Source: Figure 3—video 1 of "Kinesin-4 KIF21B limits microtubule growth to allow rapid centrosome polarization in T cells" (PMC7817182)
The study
The authors use Jurkat cells, a human T cell line, placed on glass coated with anti-CD3 antibody. The coated glass stands in for an antigen-presenting cell, so the cell is activated and forms an immunological synapse against it. They knock out KIF21B, a kinesin-4 family protein, or put it back, and study microtubules and centrosome position.

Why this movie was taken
It is part of the basic description of KIF21B in living T cells. It shows part of one KIF21B-knockout cell (clone KO #2) stably expressing full-length KIF21B tagged with GFP, the only marker; microtubules are not labelled. TIRF microscopy images only a thin layer next to the glass, at the synapse. Single panel, shown in inverted grey, so GFP signal is dark. Taken at 10 frames per second, played at 20; the printed clock runs from 0.0 to 8.3 s. Scale bar 5 µm.

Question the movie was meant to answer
How is KIF21B-GFP distributed in the part of the cell next to the glass, and how does it behave over time?

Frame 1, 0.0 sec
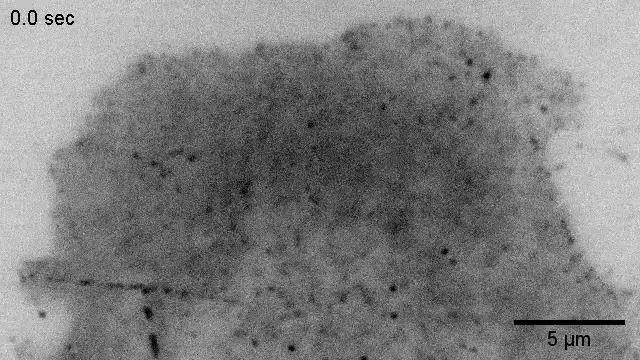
The flat sheet here is part of a Jurkat T cell spread on anti-CD3, which engages its T-cell receptors and makes it build an immunological synapse against the glass. In such cells, microtubules radiate from the centrosome, which dynein pulls toward the synapse, and many plus ends reach the periphery. KIF21B is a dimeric kinesin-4 known from other work to walk to plus ends, where it slows growth and promotes pausing and catastrophe, limiting microtubule length [PMC5383399]. Because the cell's own KIF21B is knocked out, the GFP reports only the reintroduced motor. The movie asks whether that motor is mainly free in the cytoplasm or walks along microtubules and gathers at their ends.

At the start, the cell is already broadly spread. Much of its KIF21B-GFP forms a diffuse haze, probably unbound motor in the cytoplasm, though its unevenness may partly reflect how closely the membrane sits to the glass. Discrete puncta stand out in the interior and along the margin; these could be small groups of motors on microtubules, or immobile aggregates. Running inward from the base of a side protrusion, puncta line up in a straight row several micrometres long, suggesting motors along a microtubule or bundle, with elongated accumulations nearby. One frame cannot show which are moving.

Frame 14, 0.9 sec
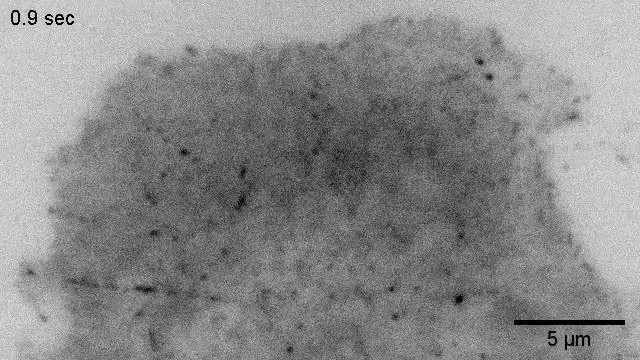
KIF21B is already walking while other motors sit still or come and go. One punctum in the cell interior advances steadily about 1 µm toward the nearest side margin in 0.9 s. On the long straight row, several beads shift outward together, toward the protrusion, by about 0.5–0.7 µm, while at least one bright bead holds its place. Such speeds fit kinesin stepping; KIF21B-GFP averages 0.63 µm/s in COS-7 cells [PMC5383399]. A shared heading along one straight line is not what free diffusion would give, and beads passing a stationary one argue against the whole microtubule sliding. The outward heading suggests that this track's plus end lies toward the margin, though with microtubules unlabelled its polarity is inferred.

Not everything heads outward: a bright spot in the left interior drifts about 0.6 µm away from the upper margin and stretches along its path as a second appears behind it. This could be a motor on a differently oriented microtubule, or a microtubule shifting.

A nearby pair and another interior spot barely move, so they may be paused motors or aggregates. A new bright spot appears at about 0.4 s and then stays almost still, probably entering the thin TIRF layer or binding there. The elongated accumulations beside the row fade, as motors detach or their microtubule lifts from the glass.

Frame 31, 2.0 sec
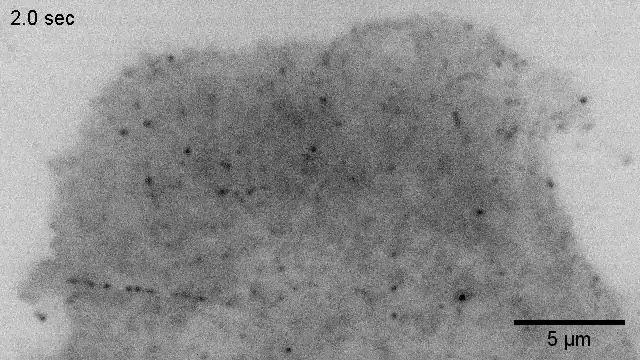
Several KIF21B puncta are now clearly processive. In the interior on the right side of the cell one covers about 1.4 µm in 1.1 s (roughly 1.2 µm/s), holding nearly one heading toward the margin, as expected of a motor walking along a microtubule. In the left interior, two puncta run one behind the other toward the left margin and a third heads toward the upper left margin, each covering about 0.6–0.8 µm by now. Outward runs on opposite sides at once fit motors stepping on radiating microtubules better than bulk flow.

Beads on the long line keep streaming outward: one travels about 1.1 µm toward the protrusion in 1.1 s, others more slowly. The line itself, roughly 6 µm long, keeps its course, so a stable track probably carries a succession of motors. No lasting build-up at its margin end is evident.

Binding elsewhere is brief: the elongated accumulations in the left interior begin to break up within about 0.2 s, and new puncta appear close by. That is too quick for a whole microtubule to disassemble; detachment or movement out of the TIRF layer is likelier. The bright spot near the right-hand walker, the neighbouring pair and a lower interior spot shift at most about 0.2 µm, so they remain candidates for paused motors or aggregates.

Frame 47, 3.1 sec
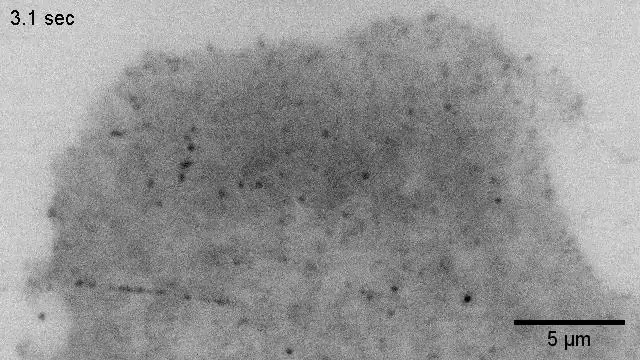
KIF21B keeps walking, and one motor changes course. The processive punctum on the right covers another 1 µm in 1.1 s, but at about 2.5 s it turns by some 40° and slows from about 1.2 to roughly 0.6 µm/s. It probably follows a bent microtubule or switches to a crossing one; either could slow it. Such long runs, straight on each side of the turn, strongly favour stepping over diffusion.

In the left interior, the punctum heading for the upper left margin runs on at about 1 µm/s until roughly 2.8 s and stops, while fainter ones follow on the same path. Of the pair heading left, the leader stalls well short of the margin from about 2.0 s and the follower catches up with it near 3 s. A shared stopping place could be an obstacle or a microtubule end.

Other motors bind without walking. A central punctum appears at about 2.2 s and holds its place while dimming. In the left interior, a short row of puncta assembles from about 2.5 s and now spans roughly 2 µm. Its main spots hardly move, so several motors probably sit on one microtubule segment that was newly occupied or newly brought close to the glass.

On the long line, beads go on moving outward, mostly 0.4–0.6 µm in this second, without lasting build-up at the margin end. The brightest spot creeps only about 0.2 µm.

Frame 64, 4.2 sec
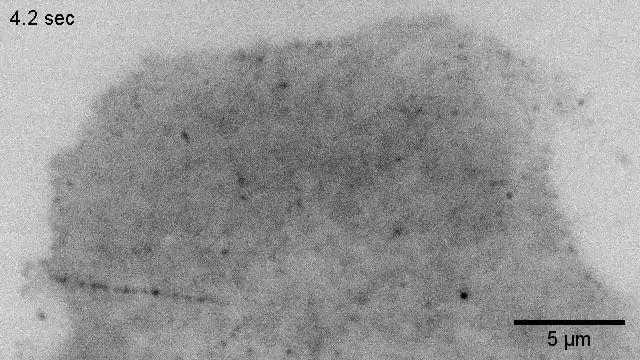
KIF21B keeps walking but not at constant speed. The processive punctum near the right side hardly advances from 3.1 to 3.6 s, then resumes toward the margin, covering about 0.5 µm in 1.1 s overall, half its rate in the previous second. It may be pausing at an obstacle or changing how it engages the microtubule.

On the long line, several beads move outward at different speeds: a bright one covers about 0.9 µm between 3.3 and 4.1 s, another from about 3.5 s covers 0.5–0.6 µm, and an outer one advances about 0.7 µm to the base of the protrusion. If this is KIF21B stepping, that track's plus end points outward. Unequal speeds also argue against one microtubule sliding as a whole. Signal now reaches the margin almost without gaps, so more of the track is occupied or close to the glass, but no lasting cap has formed at its end.

In the left interior, the short row has mostly faded by 3.5 s, yet its outermost punctum persists and begins to walk, moving about 0.7 µm outward by now: a motor that was paused can resume. The smaller spots beside the brightest punctum vanish, which argues against their being fixed aggregates. The brightest punctum persists, drifting only about 0.2 µm.

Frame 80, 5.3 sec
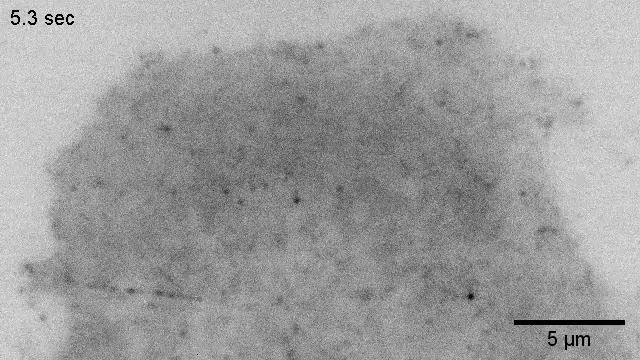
KIF21B goes on walking outward on both sides of the cell, but some now moves inward too. The punctum that left the short row runs about 0.9 µm toward the left margin in 1.1 s, while the one on the right continues toward its own margin more slowly, about 0.6 µm. Near the brightest punctum, another punctum appears at about 4.3 s and moves at about 1.1 µm/s away from the right margin, toward the interior. Opposite headings at once rule against bulk flow. If the inward runner is also KIF21B stepping to plus ends, not every microtubule here points outward; being carried on a moving microtubule or by another motor is also possible.

On the long beaded line, an inner bead moves about 0.5 µm marginward between 4.4 and 5.1 s, and the leading bead walks about 1.2 µm into the protrusion. A weak spot then remains near the protrusion's tip. It might be motor held at the track's end, or merely a fold of membrane; the margin stretch of the line has otherwise thinned.

Other motors bind without walking. A punctum appears in the central interior by 4.7 s and stays put through 5.3 s, while its neighbours come and go. The brightest punctum creeps about 0.3 µm toward the right margin, so it may be a slow or hindered motor cluster rather than a fixed aggregate.

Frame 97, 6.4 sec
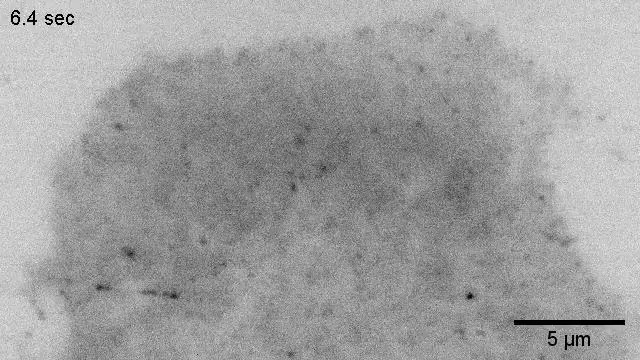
KIF21B puncta move along several separate paths, each at its own speed. The left interior punctum covers about 2.1 µm toward the left margin in 1.1 s, with most of that after 5.9 s. Its final stretch, about 1 µm in 0.4 s, is several times the 0.63 µm/s average reported for KIF21B in COS-7 cells [PMC5383399], so stepping alone probably does not explain it; a sliding or swinging microtubule may carry the motor. The right-hand one advances about 0.9 µm and now sits at its margin, with no build-up of signal there yet.

A separate punctum, about 1.5 µm from the long beaded line, brightens as it moves about 0.8 µm toward the left margin. The central punctum I called stationary creeps about 0.6 µm toward the far upper margin, so it was probably paused. Near the brightest punctum, the inward runner continues at about 1.1 µm/s, and from about 5.6 s a second follows the same path inward. Most headings diverge from the interior, but this path does not.

On the long line, one bead walks about 1 µm outward and catches up with another that has stalled, while an inner one holds its place from about 6.2 s. The stretch nearest the margin empties as beads walk off it. The weak spot near the protrusion's tip remains. The brightest punctum has stopped creeping, so an aggregate or stalled cluster remains possible.

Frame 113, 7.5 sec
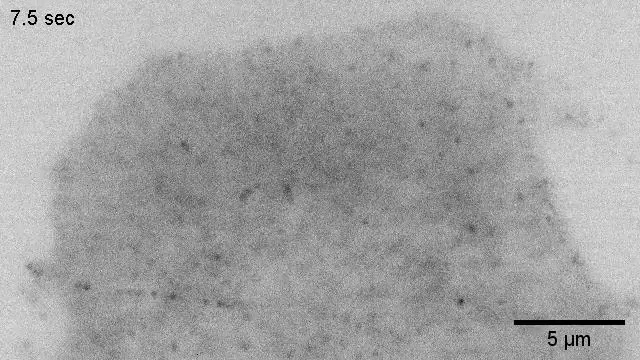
KIF21B keeps moving outward along the long track while other motors drop off or dwell without walking. The outermost bead, which has been walking along this track since about 4.6 s, travels another 0.9 µm toward the left margin in 1.1 s, as expected of plus-end-directed stepping. Farther in, one bead stays nearly fixed until about 7.3 s while others creep outward past the middle of the line, and beads again occupy its inner end from about 6.9 s, giving roughly 7 µm. More motors have probably bound, or more of the microtubule has come close to the glass. The weak spot near the protrusion's tip persists, so a small group of motors could be held there.

The fast left-interior punctum barely moves by 6.6 s and is gone by 6.7 s, well short of the margin, so that run probably ended by detachment or exit from the TIRF layer. The separate punctum near the long track is also lost after 6.6 s. On the opposite side the leading inward runner fades at about 7.4 s, having covered more than 3 µm.

The brightest punctum dims and shifts about 0.4–0.5 µm inward after 6.9 s. An aggregate fixed to the glass is now unlikely; a weakly attached cluster or a shifting microtubule could explain it. Near the upper right margin, a punctum appears by 7.1 s and stays put, perhaps paused.

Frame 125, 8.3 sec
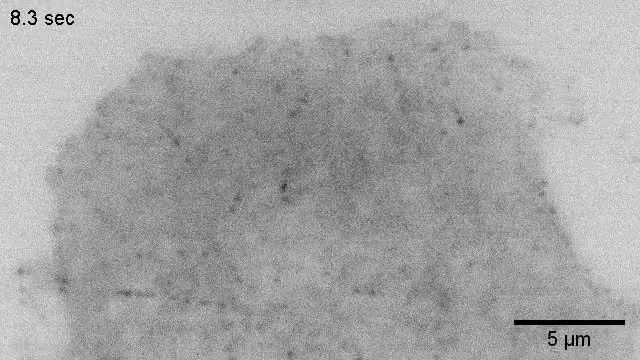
KIF21B is still making outward runs as the recording ends. The outer bead on the long track travels about 1 µm in 0.8 s and reaches the cell margin at the base of the protrusion. On the opposite side, another punctum runs about 0.9 µm toward the upper margin and brightens, perhaps by gaining motors or moving closer to the glass. The second inward runner, fainter now, still heads into the interior.

Other motors dwell: a left interior punctum holds from 7.6 to 8.0 s, then slips about 0.25 µm toward the left margin and dims. Both bright spots in the right interior fade by about 8.1 s, further weakening the fixed-aggregate reading. Beads farther in on the long track flicker but remain in place or keep moving outward, so its underlying microtubule probably persists while motors walk along it.

Over 8.3 s, a diffuse, probably largely unbound pool coexists with brief binding, pauses and mostly outward runs. The cell outline has changed by at most about 0.5 µm, so these runs are not the cell itself sliding. Overall GFP signal has fallen by nearly half, mostly by bleaching, so late fading need not mean unbinding. No strong tip accumulation appears, though a weak spot stays near the tip of the protrusion; this movie cannot show effects on microtubule growth.

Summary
KIF21B is a dimeric kinesin-4 known from other work to walk to microtubule plus ends and promote pausing and catastrophe there [PMC5383399]. Here the reintroduced motor explores the synaptic face of a T cell already spread on anti-CD3. Throughout, a diffuse, probably largely unbound pool coexists with discrete puncta that bind, pause, walk or disappear. From 0.0 s one punctum walks toward the right margin at about 1.2 µm/s, turns and slows at about 2.5 s, nearly stalls between 3.1 and 3.6 s, resumes, and arrives near 6.4 s, after more than 5 µm. Puncta on the left run toward the left and upper left margins from about 1 s; another leaves a stationary row after 3.1 s, moves left until 6.6 s with a very fast final stretch, then vanishes. A straight line, roughly 6–8 µm long, carries a succession of beads that move outward throughout at about 0.5–1 µm/s, with some pausing. Most runs head outward, fitting microtubules radiating with plus ends toward the periphery, but two puncta on the right follow one path inward at about 1.1 µm/s (4.3–8.2 s). Polarity is inferred.

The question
The movie answers this partly. KIF21B-GFP is mostly diffuse next to the glass, with scattered puncta and one beaded linear array (0.0, 2.0 and 4.2 s). The movement of some puncta is clear: the right-hand run (0.0–6.4 s), the left-interior runs (1.2–3.0 and 3.1–6.6 s) and the stream of beads along the long line (0.0–8.3 s) show directed travel, interrupted by pauses. Other puncta stay put or last under a second. No strong accumulation appears at any presumed microtubule end; a weak spot near the tip of the protrusion, from about 5.2 s, is the only lasting candidate and could be a membrane fold. GFP contrast falls by nearly half over the recording, mostly by bleaching, so weak late signals are easily missed. Without a microtubule label, binding to microtubules, polarity and tip arrival remain inferred, and part of one cell over 8.3 s cannot establish typical behaviour.

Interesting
1. One track carries a steady stream of motors outward, while other paths carry one to three. KIF21B may prefer stable, modified or bundled microtubules, or this one may simply lie closest to the glass. Kinesin-1 selects a stable subset in COS cells, whereas kinesin-2 and kinesin-3 motors do not [PMC2749942]. Outward streaming is fairly certain; confidence in preference is low. Test: co-image microtubules with TIRF and a 3D method, then stain for acetylation and detyrosination.

2. Puncta change pace. The right-hand one slows to about half its speed where its path turns, while the left-interior one speeds up to roughly 2.5–3 µm/s, beyond the 0.63 µm/s average in COS-7 cells [PMC5383399]. Track switching, obstacles or autoinhibition could slow a motor; a moving microtubule better explains the burst. Variable speed is fairly certain; its cause is not. Test: track puncta by intensity with labelled microtubules, and compare purified motors on bare and MAP-coated microtubules.

3. Two puncta follow one path inward, away from the right margin, one behind the other. Some microtubules at the synapse may lie with plus ends pointing inward or run across the cell, or these puncta may be carried by something other than KIF21B. The movement is clear; confidence in its cause is low. Test: two-colour TIRF with a plus-end marker such as EB3 to read the polarity of each track.

